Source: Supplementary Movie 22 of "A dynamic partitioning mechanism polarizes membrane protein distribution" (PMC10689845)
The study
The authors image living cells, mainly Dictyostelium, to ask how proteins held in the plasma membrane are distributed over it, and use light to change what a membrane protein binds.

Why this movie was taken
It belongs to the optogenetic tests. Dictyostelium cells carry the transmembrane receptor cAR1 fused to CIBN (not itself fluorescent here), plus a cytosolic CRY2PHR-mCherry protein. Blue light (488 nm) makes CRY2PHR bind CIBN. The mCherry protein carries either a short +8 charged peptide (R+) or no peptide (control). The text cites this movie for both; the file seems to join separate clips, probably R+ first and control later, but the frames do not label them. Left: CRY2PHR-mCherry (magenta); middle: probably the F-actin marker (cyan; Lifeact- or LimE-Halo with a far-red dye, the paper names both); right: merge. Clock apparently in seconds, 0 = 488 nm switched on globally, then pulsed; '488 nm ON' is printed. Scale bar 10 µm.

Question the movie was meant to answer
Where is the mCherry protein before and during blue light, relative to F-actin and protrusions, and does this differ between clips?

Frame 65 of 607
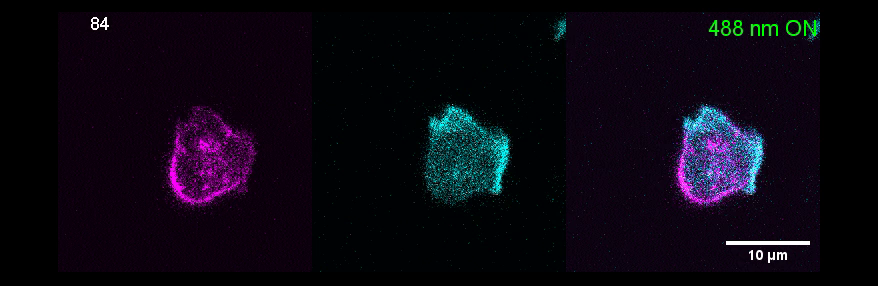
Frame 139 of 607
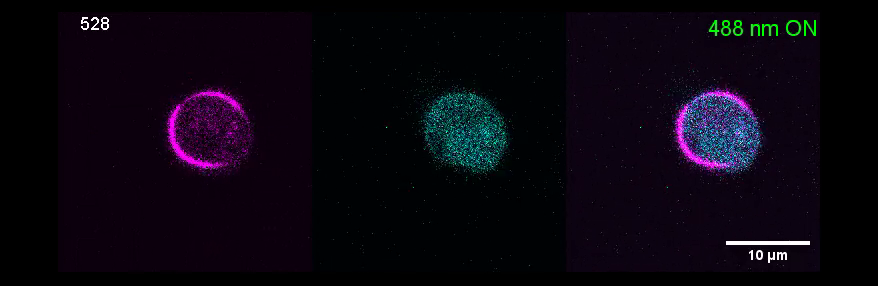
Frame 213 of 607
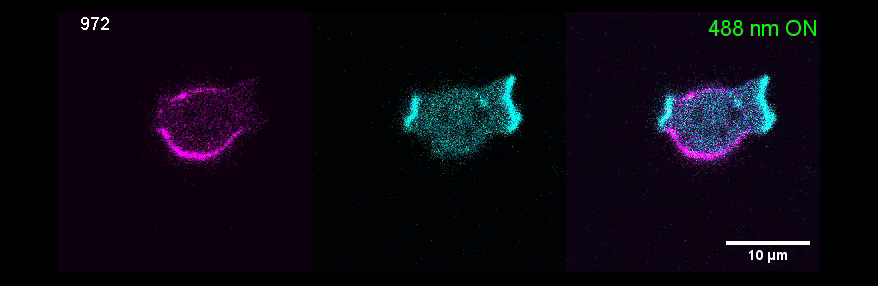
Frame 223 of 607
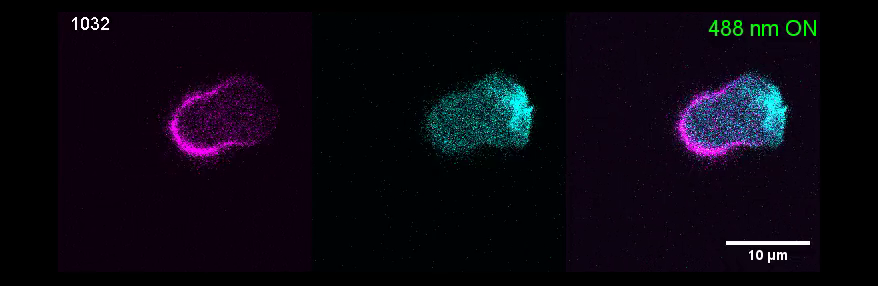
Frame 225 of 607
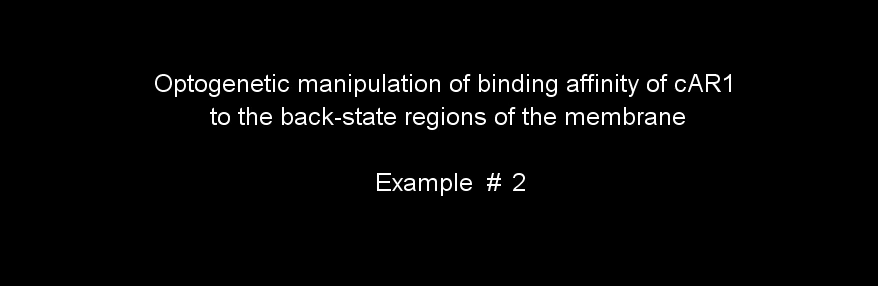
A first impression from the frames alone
Membrane 'memory': cAR1 complex return after F-actin loss takes a variable time. Frames: at 324 s and 528 s the cell is round with little cortical F-actin, yet one side still lacks the complex. By the notes, other former fronts refill in about 12-24 s, and one is only partly refilled about a minute after shutdown. Inference: a fixed-rate diffusive refill of similar gaps would not give this spread, so some front-like state of the inner leaflet may outlast F-actin by different amounts at different sites. Alternatives are weak F-actin below detection, shifts in optical section, or out-of-plane fronts. Frames are 12 s apart, so short lags are coarse.

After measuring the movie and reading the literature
Slow, uneven receptor return after actin fronts collapse
In one filmed amoeba, a light-recruited receptor complex that had been excluded from actin-rich protrusions came back at very unequal speeds after four collapses, but in none of the four clearly slower than the receptor's known sluggish diffusion would allow, so a membrane memory is not needed, though it is not excluded.

The tests that would settle the cause (3D imaging, a charge or Ras sensor, FRAP, latrunculin) cannot be run on this movie. What can be said concerns one cell and four collapses.

I unwrapped the edge of the first R+ cell into 48 sectors and followed mCherry and F-actin. The complex does return unevenly. Of the three listed dark sites, only one is clean: at 528-540 s the right side stays at 1.04-1.23 while neighbouring sectors rise to 2.8-2.9 at similar F-actin levels. At 324 s the dark lower-right edge already has new F-actin (1.82, after 0.97 at 300 s). At 840-888 s the right edge stays dark (0.70-0.98), but an F-actin spike persists at the tip. By contrast, at 588-612 s separate gaps partly fill within one to two frames.

The first reader argued that this spread implies a membrane memory. The slow cases do not require it. cAR1 diffuses at 0.027 um2/s (quoted in PMC3770602). On a sphere of this size, a 90-125 degree gap would regain only 15-24% of back level in 60 s, with an almost empty centre. Contour fits give return that is clearly slower than cAR1 diffusion in 0 of 4 episodes. These fits average over a gap and cannot rule out a hold at a single sector.

Diffusion is not a full account. Three of four episodes are about 2-20 times faster than 0.027. In-plane signal rises 17-32% during collapses, suggesting supply from outside the imaged line, but this is inferred. Cell rounding does not explain the difference: outline area falls 13% at 588-600 s, when return is fast, and also 13% over 264-312 s, when it is slow. A sudden change of membrane state at 588-612 s is possible and untested.

Movies 1 and 4 show a related lag: PKBR1 constructs half-return at a median 35 s while PIP3 half-falls at 14 s, in 2 of 2 movies. The lag did not grow with distance to never-activated membrane, which counts against simple edge diffusion, though the measure is crude and the proteins differ.

The paper shows exclusion and readjustment (Fig. 7b, the same cell; Supplementary Fig. 14) but not refill timing. Pseudopod positional memory and Ras patch lifetimes are already described (PMC7465517). My reading is slow receptor diffusion plus gap size, recurrent protrusion and out-of-plane supply, at about even odds, with a modest chance of site-dependent membrane memory.

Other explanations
1. Front-like state outlasting actin by site-dependent times (about 0.2). For: dark sites at 300 and 540 s make new actin at the same place by 312-336 and 564-576 s; at 528 s actin does not separate dark from refilling sites; separate gaps return together at 588-612 s; wave lag independent of distance. Against: 0 of 4 episodes clearly slower than cAR1 diffusion; upper left partly refilled by 540 s (2.79) yet refired by 564 s (actin 2.60), so dark is not the same as primed; in 2 of 2 wave movies PIP3 had fallen about 21 s before the protein half-returned, which argues against persistent PIP3 there but not against a persistent charge or refractory state.

2. Residual, returning or out-of-plane actin (about 0.2; affects 2 of the 3 listed dark sites). For: actin 1.44-1.82 at 312-324 s, spike at 852-888 s, internal cup-like actin at 336 and 588 s. Against: right side at 528-540 s has actin 1.11-1.31, similar to refilling sectors.

3. Focus shift or display (about 0.07). For: in-plane signal is not conserved (+17 to +32%). Against: cytosol mCherry (34-37) and back signal (224-225) steady at 588-624 s. No z-stack, not excluded.

4. Fresh recruitment from cytosol (about 0.03). Against: cytosol mCherry 36.6, 36.7, 34.9 at 588, 600, 612 s; a small drop, so a small part is possible.

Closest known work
Nearest: PMC3770602 (opened, passages): labelled cAR1 patches spread only slowly, D 2.7x10^-10 cm2/s. Same: slow in-membrane return of cAR1. Different: no R+ complex, no collapsed fronts.
PMC10689845 (source, opened): same cell; exclusion and partitioning; no refill timing.
PMC7465517 (opened, passages): Ras patches last about 16 s without F-actin, 42 s with it; pseudopods recur at earlier positions. Same idea as the memory reading; no back-protein refill.
PMC10022678 (opened, passages): shared slow and middle diffusion states of Dictyostelium membrane proteins; no refill.
PMC12380181 (opened, passages): review; surface charge falls at fronts even without actin; no refill timing in the passages read.
PMC3199247, PMC6432713, PMC6203803: search results only, not opened. PMC10029748: could not be opened.
Left as new: unequal refill times of this synthetic complex after four collapses in one cell.

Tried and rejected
One diffusion value for all four episodes: rejected, effective D 0.02-0.55 um2/s. Fits ending after actin returns or the edge re-dims (552 s: 0.005; 660 s: 0.076) were not used. Rounding as the sole reason for fast refill: rejected, similar area falls go with slow refill. Lag versus distance in Movies 1 and 4: no positive dependence. Actin level as predictor of dark sites at 528 s: none seen. Duplicate-frame artefact: excluded. Not done: timing in the second R+ clip, measurement of the control clip, other movies.

